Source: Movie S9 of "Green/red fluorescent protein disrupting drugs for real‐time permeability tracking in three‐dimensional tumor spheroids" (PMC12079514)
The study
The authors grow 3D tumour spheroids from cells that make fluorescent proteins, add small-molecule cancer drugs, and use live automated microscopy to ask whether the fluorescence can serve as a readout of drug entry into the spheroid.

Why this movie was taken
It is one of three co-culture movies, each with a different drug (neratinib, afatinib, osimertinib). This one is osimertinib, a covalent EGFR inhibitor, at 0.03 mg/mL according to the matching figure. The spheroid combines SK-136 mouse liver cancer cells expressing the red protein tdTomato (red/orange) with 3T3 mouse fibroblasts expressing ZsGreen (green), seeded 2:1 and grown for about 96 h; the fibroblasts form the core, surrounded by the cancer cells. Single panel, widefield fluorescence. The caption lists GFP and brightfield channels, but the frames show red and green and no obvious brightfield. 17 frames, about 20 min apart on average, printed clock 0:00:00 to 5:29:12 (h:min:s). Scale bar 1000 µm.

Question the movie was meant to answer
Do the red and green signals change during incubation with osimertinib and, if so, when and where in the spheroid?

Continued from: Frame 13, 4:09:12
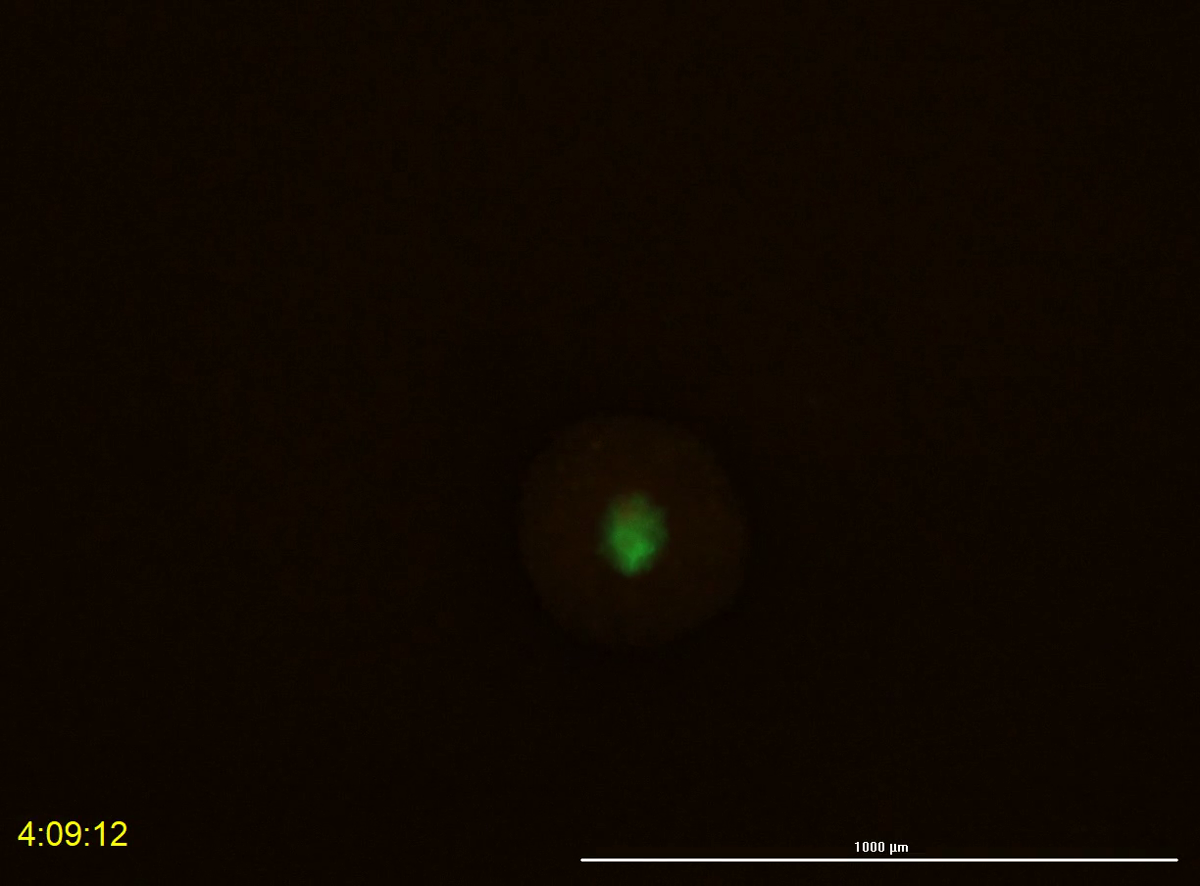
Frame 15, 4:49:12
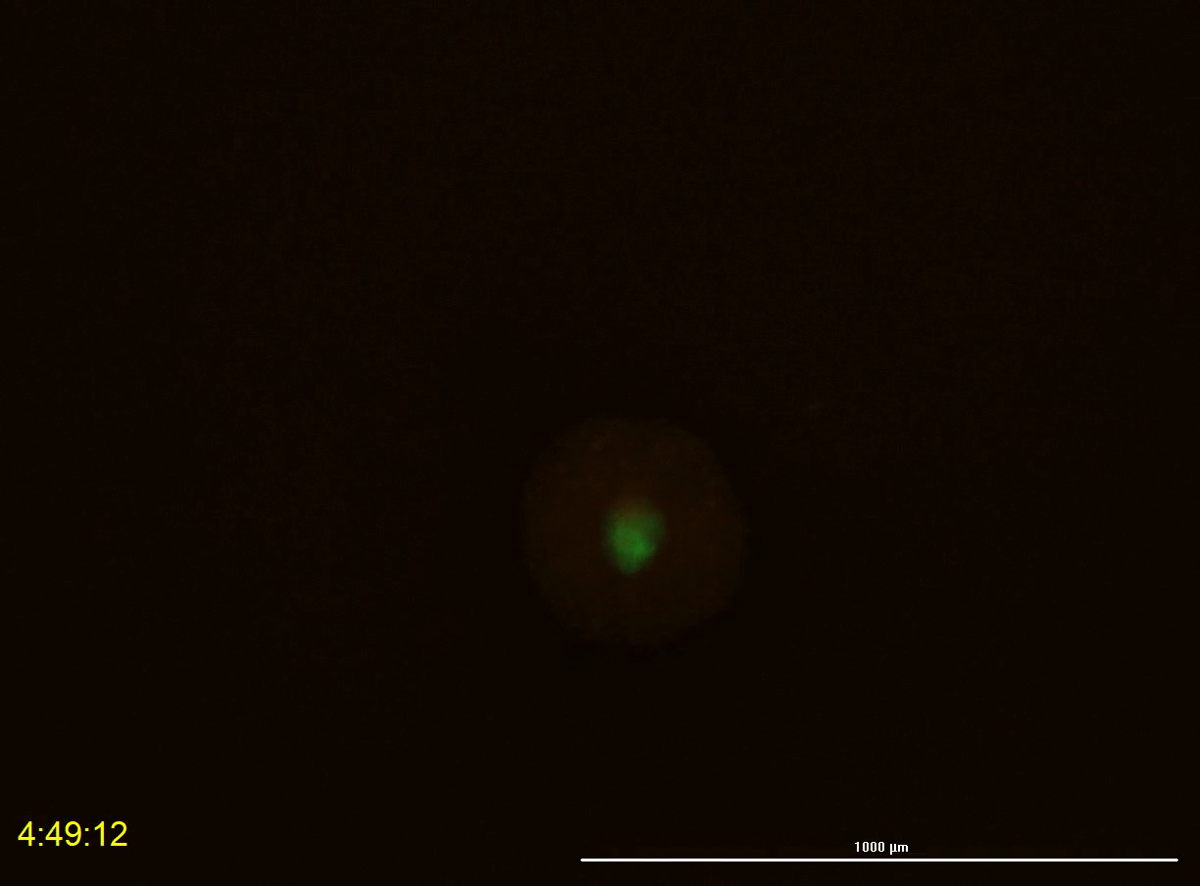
The fibroblasts lose ZsGreen faster, especially in the second 20 minutes, and the loss is now uneven across the core. One end, already dimmer, fades into the shell's haze and retreats most, whereas the outer edge of the opposite end moves little. The visible core shrinks to about 100 by 130 µm over 40 minutes. Its outline at half its own peak brightness shrinks too, from about 92 to 79 µm in length, which uniform dimming would not do, so the end that fades is losing a larger share of its reporter. Both ends border dead cancer cells, so this is a lopsided retreat rather than an even inward front; fibroblasts at the fading end may be more exposed or less tolerant.

The core also loses its lobed, cell-scale texture. Slow leakage could do this if ZsGreen spreads out of individual cells, though a slight focus shift would blur them too; quenching could account for the dimming. No cell goes dark abruptly, as cancer cells did.

The shell still spans about 380 µm, so its cell remains stay together, and their haze in the tdTomato channel brightens by roughly another third. This continues the rise seen at 4:09:12 and makes leftover tdTomato an incomplete explanation. Without a viability marker, the remaining ZsGreen cannot show whether the fibroblasts live.

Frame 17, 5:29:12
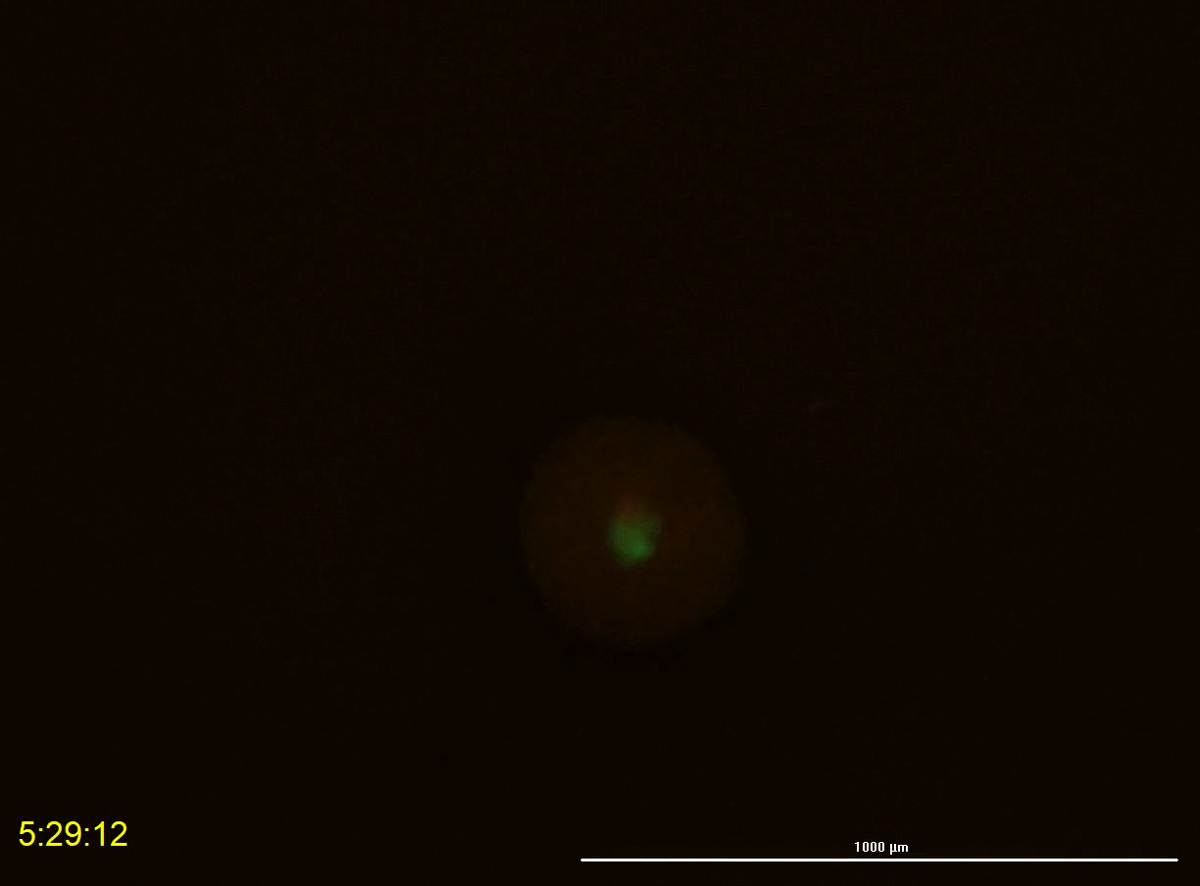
The fibroblasts go on losing ZsGreen without any abrupt step, and both ends of the core now fade. The end that had held its edge retreats as well, so the visible core shrinks from about 100 by 130 µm to about 90 by 90 µm, with one brighter patch left off-centre. Its outline at half peak brightness contracts with it, so the margins are losing a larger share than the middle, as expected if damage enters from the dead shell; a contracting core that is also losing protein would look similar.

A small tdTomato-like patch stands out beside the fading end. It was present before at about the same brightness, so it is probably residual protein in or around inner cancer cells, unmasked as ZsGreen fades. The shell still spans about 370 µm, and its haze goes on brightening, to about two and a half times its low at 3:09:12, though still less than a tenth of the starting tdTomato signal. The source is unknown.

Overall, the cancer cells lost tdTomato mostly between about 1:30 and 3:10, cell by cell, while ZsGreen declined gradually afterwards and persists at the end. This order fits osimertinib toxicity striking the shell first, but different reporter leakage or stability could contribute, and without an untreated spheroid this movie alone cannot time drug entry.

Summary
3T3 fibroblasts expressing ZsGreen form a core inside a shell of SK-136 cancer cells expressing tdTomato. Without vessels, osimertinib must diffuse inward from the medium. At roughly 60 µM it probably acts through general toxicity as well as EGFR.

During the first 49 minutes the spheroid narrows, brightens and recovers; the neratinib and afatinib co-cultures do the same at the same clock times, so this is probably handling, geometry or imaging. From about 1:29 the cancer shell turns slightly patchy. Between 1:49 and 2:49 most cancer cells lose tdTomato, neighbours at different times, which fits soluble protein escaping through failing membranes. The last bright cells, mostly at the rim, are gone by about 3:09. A faint disc about 370–380 µm across remains, so the cell remains probably hold together; its haze then brightens steadily to the end.

The fibroblasts lose about a third of their ZsGreen signal between 0:49 and 1:29, hold roughly level to 2:09, then fade gradually. Their visible core shrinks from about 125 by 140 µm at 2:49 to 90 by 90 µm at 5:29 and is still fluorescent. Leakage and quenching remain possible; bleaching alone is unlikely, because ZsGreen in the neratinib co-culture, imaged on the same schedule, holds until about 4:09.

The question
Yes, both signals fall during incubation. tdTomato is strong throughout the shell at 0:49:12, slightly patchy by 1:29:12, about a third of its earlier level by 2:09:12 and almost gone at 2:49:12. ZsGreen outlasts it: after an early partial dip it fades nearly uniformly until about 4:09:12, then retreats from the margins, persisting at 5:29:12. The main loss therefore comes in the shell before the core. Inside the shell it is scattered, with the rim keeping slightly more at 2:09:12, so no inward front appears. The neratinib movie does show the outer shell going dark well before the inner shell, so such a front would have been visible.

The movie answers when and where clearly for tdTomato, and partly for ZsGreen, because widefield blur hides how the core's edge retreats. Without an untreated spheroid or a drug or viability signal, it does not show that osimertinib caused the changes or when it entered.

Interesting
First, the last cancer cells to keep tdTomato sit mostly at the rim, nearest the medium (2:29–2:49). Better oxygen and nutrients may help them tolerate the drug, or they may differ in drug uptake. The pattern is fairly clear, the cause uncertain. Confocal imaging with a membrane-impermeant death dye and a hypoxia marker would test this.

Second, after tdTomato is lost, the dead shell's haze in that channel grows about two and a half times from 3:09 to 5:29. Leftover tdTomato should only fall, so autofluorescence of dying cells or fluorescence from retained drug may build up. The rise is fairly certain though faint, the source unknown. Spectral imaging and drug-treated spheroids without reporters would separate these.

Third, tdTomato vanishes abruptly in single cells, whereas ZsGreen declines smoothly. Fibroblasts may be protected or tolerant, tetrameric ZsGreen may escape more slowly, or it may simply survive longer: in cell lysates ZsGreen fades little over six hours, whereas DsRed, tdTomato's parent protein, fades strongly within two (PMC9384993). The contrast is moderately certain, the cause open. Swapping the reporters between cell types, and treating each type alone, would separate these.

